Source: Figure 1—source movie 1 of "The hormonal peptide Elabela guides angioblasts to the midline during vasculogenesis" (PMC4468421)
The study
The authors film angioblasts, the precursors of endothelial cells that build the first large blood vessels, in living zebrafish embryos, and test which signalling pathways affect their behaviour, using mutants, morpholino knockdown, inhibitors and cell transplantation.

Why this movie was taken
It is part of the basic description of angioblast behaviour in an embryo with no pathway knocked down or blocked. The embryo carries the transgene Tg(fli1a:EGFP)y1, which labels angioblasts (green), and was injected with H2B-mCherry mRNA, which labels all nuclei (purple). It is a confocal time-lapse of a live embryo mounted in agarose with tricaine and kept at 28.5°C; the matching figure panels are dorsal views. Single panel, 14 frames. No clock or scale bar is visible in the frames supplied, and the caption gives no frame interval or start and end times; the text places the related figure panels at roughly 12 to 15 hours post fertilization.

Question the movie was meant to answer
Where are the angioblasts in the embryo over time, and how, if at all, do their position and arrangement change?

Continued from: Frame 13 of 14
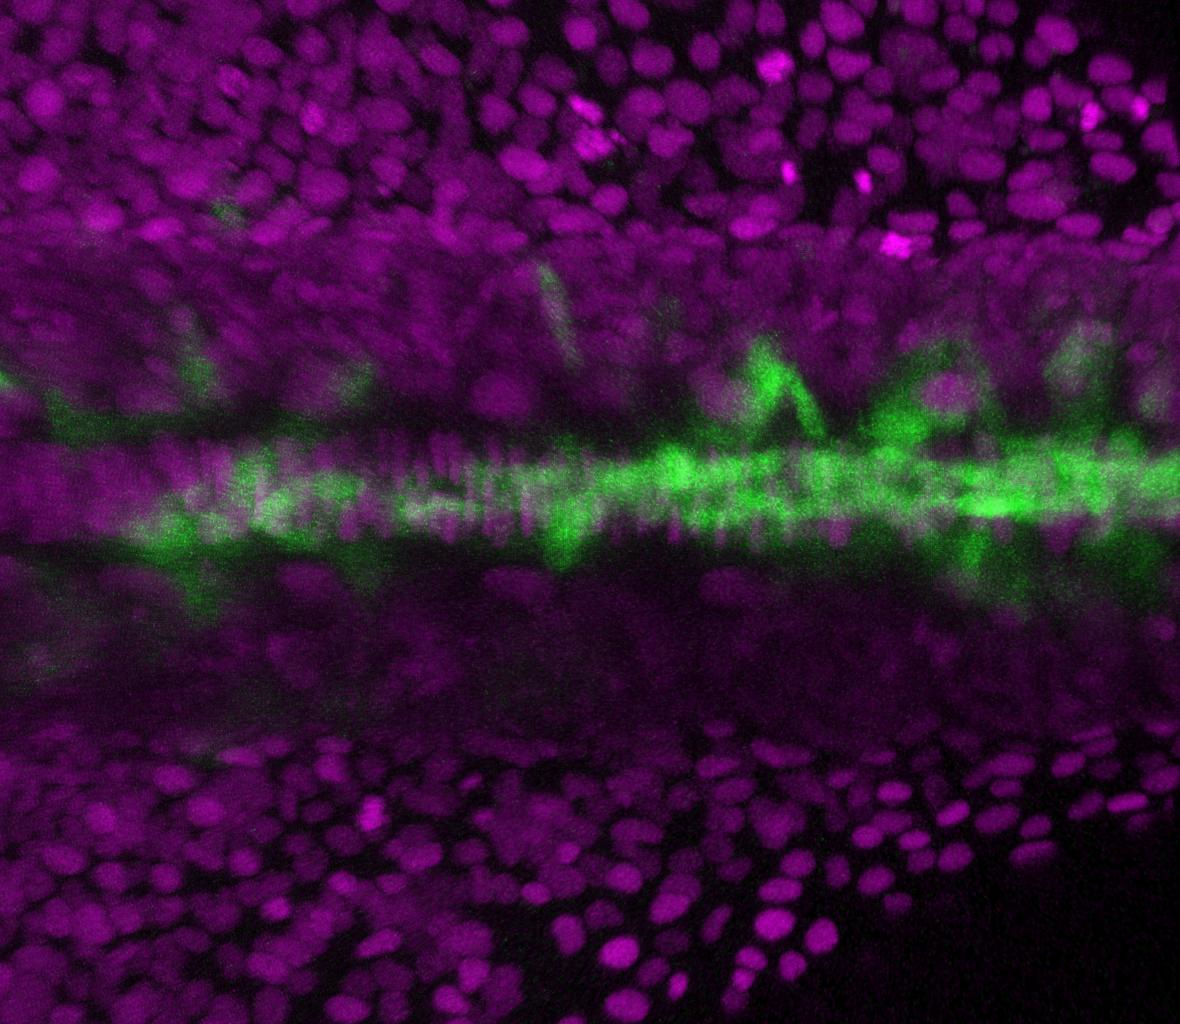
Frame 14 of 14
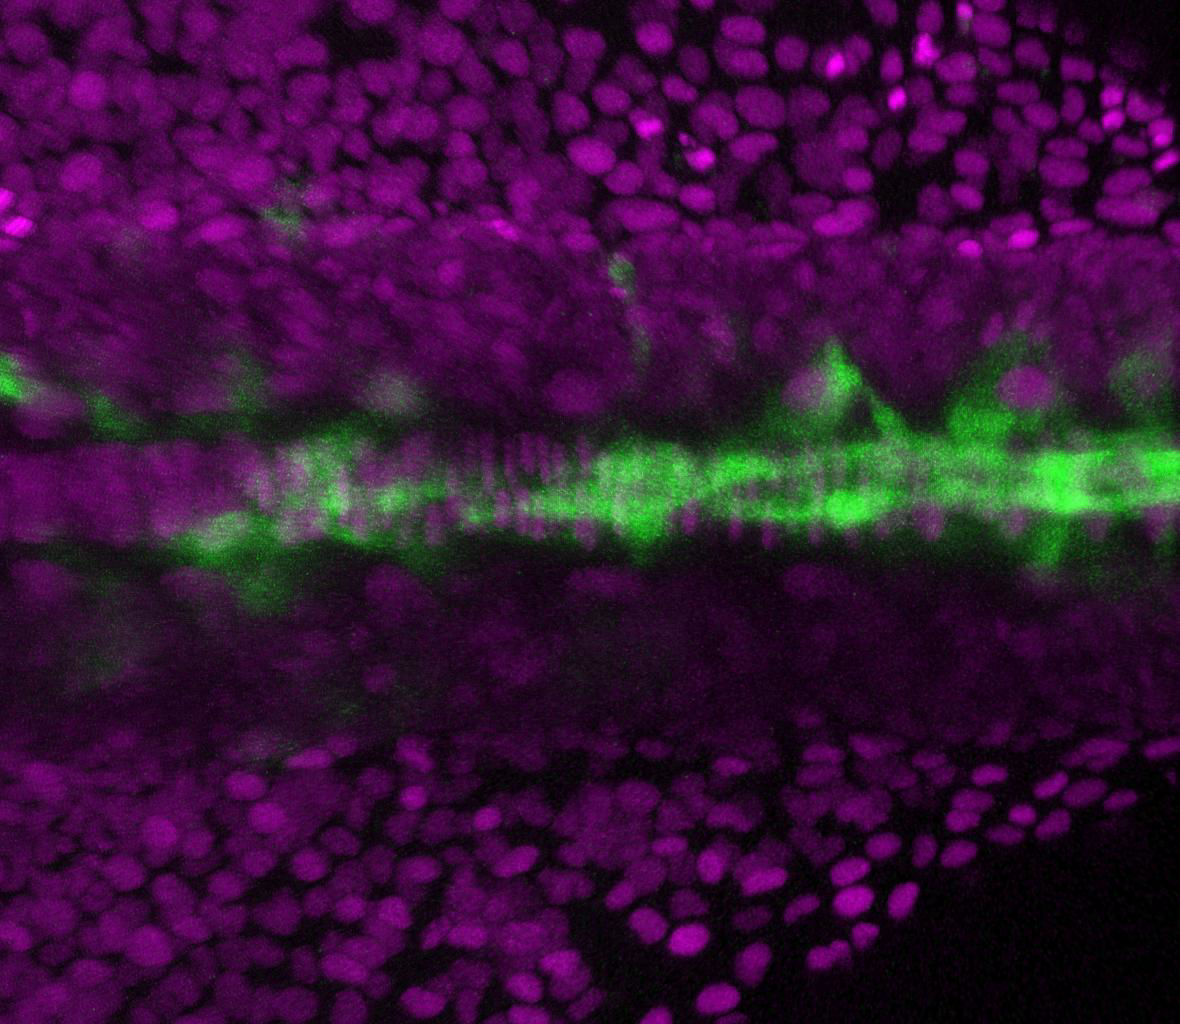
Angioblasts have largely completed the shift from two lateral bands to one midline cord at the levels now in view, and the cord is becoming more continuous. The patchy stretch behind the anterior group is now bridged by fli1a:EGFP along one side of the notochord, beside the place where the isolated cell from the dimmer flank has just reached the cord. Just posterior to it, a patchy region has become a dense cluster spanning the notochord's width, at about the level where the single cell from the brighter flank joined earlier. Both gaps therefore lie close to recent side entries, which probably supplied some of the cells; rearrangement along the axis may add to this but cannot be seen directly. Further back, brighter strands flank dimmer spaces; these are probably gaps between unevenly packed cells, and a lumen cannot be inferred.

Recruitment is slowing here but unfinished. The straggler's thin link now broadens where it joins the cord, suggesting that cell material, or a second cell, is moving inward. The far lateral spindle has a rounded outer end and a faint inner process, but has not clearly come closer to the notochord: having polarised, it may be pausing or extending a protrusion before its body follows. The most tailward angioblasts drifted out of view while still lateral, so completion there is not shown.

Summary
Angioblasts arise in the lateral plate mesoderm on both flanks and converge on the midline, where in zebrafish they build the first axial vessels. The movie has no clock; related panels fall at roughly 12–15 hours post fertilization, so I date events by frame.

In frame 1, fli1a:EGFP cells form two compact lateral bands. By frame 3, anterior cells are leaving, and by frame 5 tapering streams extend inward from both flanks and the first cells have reached the midline, probably beneath the notochord. Arrivals spread tailward at several axial levels (frame 7), merge into a nearly continuous cord (frame 9) and thicken posteriorly (frame 11). More anterior levels, carried into view later, fill last (frames 13–14), leaving a few lateral cells.

Angioblasts stretch inward and outpace neighbouring paraxial cells, and two isolated late cells can be followed from the flank to the cord (frames 7–11 and 11–13). This suggests active migration added to general mesoderm convergence. Tissue drifts tailward through the view, so the most tailward cells leave it while still lateral. The notochord slides tailward faster than the cord, which fits a cord lying separately beneath it.

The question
The angioblasts start as two bilateral bands and end mainly as one midline cord. They move inward in staggered streams and join piecemeal, in head-to-tail order across the region visible early on. The movie answers this clearly for overall position and arrangement: frame 1 shows the bands, frame 5 the streams and first arrivals, frame 9 the joining, and frames 11–14 the consolidation.

It answers only partly how individual cells move. Most cells are too crowded to track, drift changes which levels are in view, and depth beneath the notochord is inferred from a dorsal projection. Speeds cannot be given without a frame interval, and the movie does not show the guidance signals, artery or vein fate, or a lumen.

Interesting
1. Some streams follow a somite-like furrow or pass around repeated unlabelled clumps beside the notochord (frames 3, 5, 11). Somites may channel migration; elsewhere, somite shape changes open a space beneath the notochord that angioblasts enter [PMC8863375]. Moderately sure of the pattern, unsure of the cause. Test: label somite boundaries and matrix, then film angioblasts in embryos with disrupted segmentation.

2. Some anterior cells lag, then elongate: the straggler keeps a thin link to the cord (frames 9–14), and a far lateral cell becomes a spindle (frames 13–14). They could be a later-migrating group, perhaps contributing to the vein, or merely delayed. Sure of the lag, unsure of the fate. Test: photoconvert single late cells and follow them to artery or vein.

3. The cord's anterior part in the last frames is thin and patchy, and it is not the tissue that received the first cells, which had drifted tailward into the dense cord. Few lateral cells flank these anterior levels, so local supply may set cord density; the last gaps close close to where single cells enter (frames 10–14). Moderate confidence in the entries, low in the cause; rearrangement along the axis could add. Test: count lateral cells per level, then follow mosaic-labelled cells in three dimensions with drift correction.

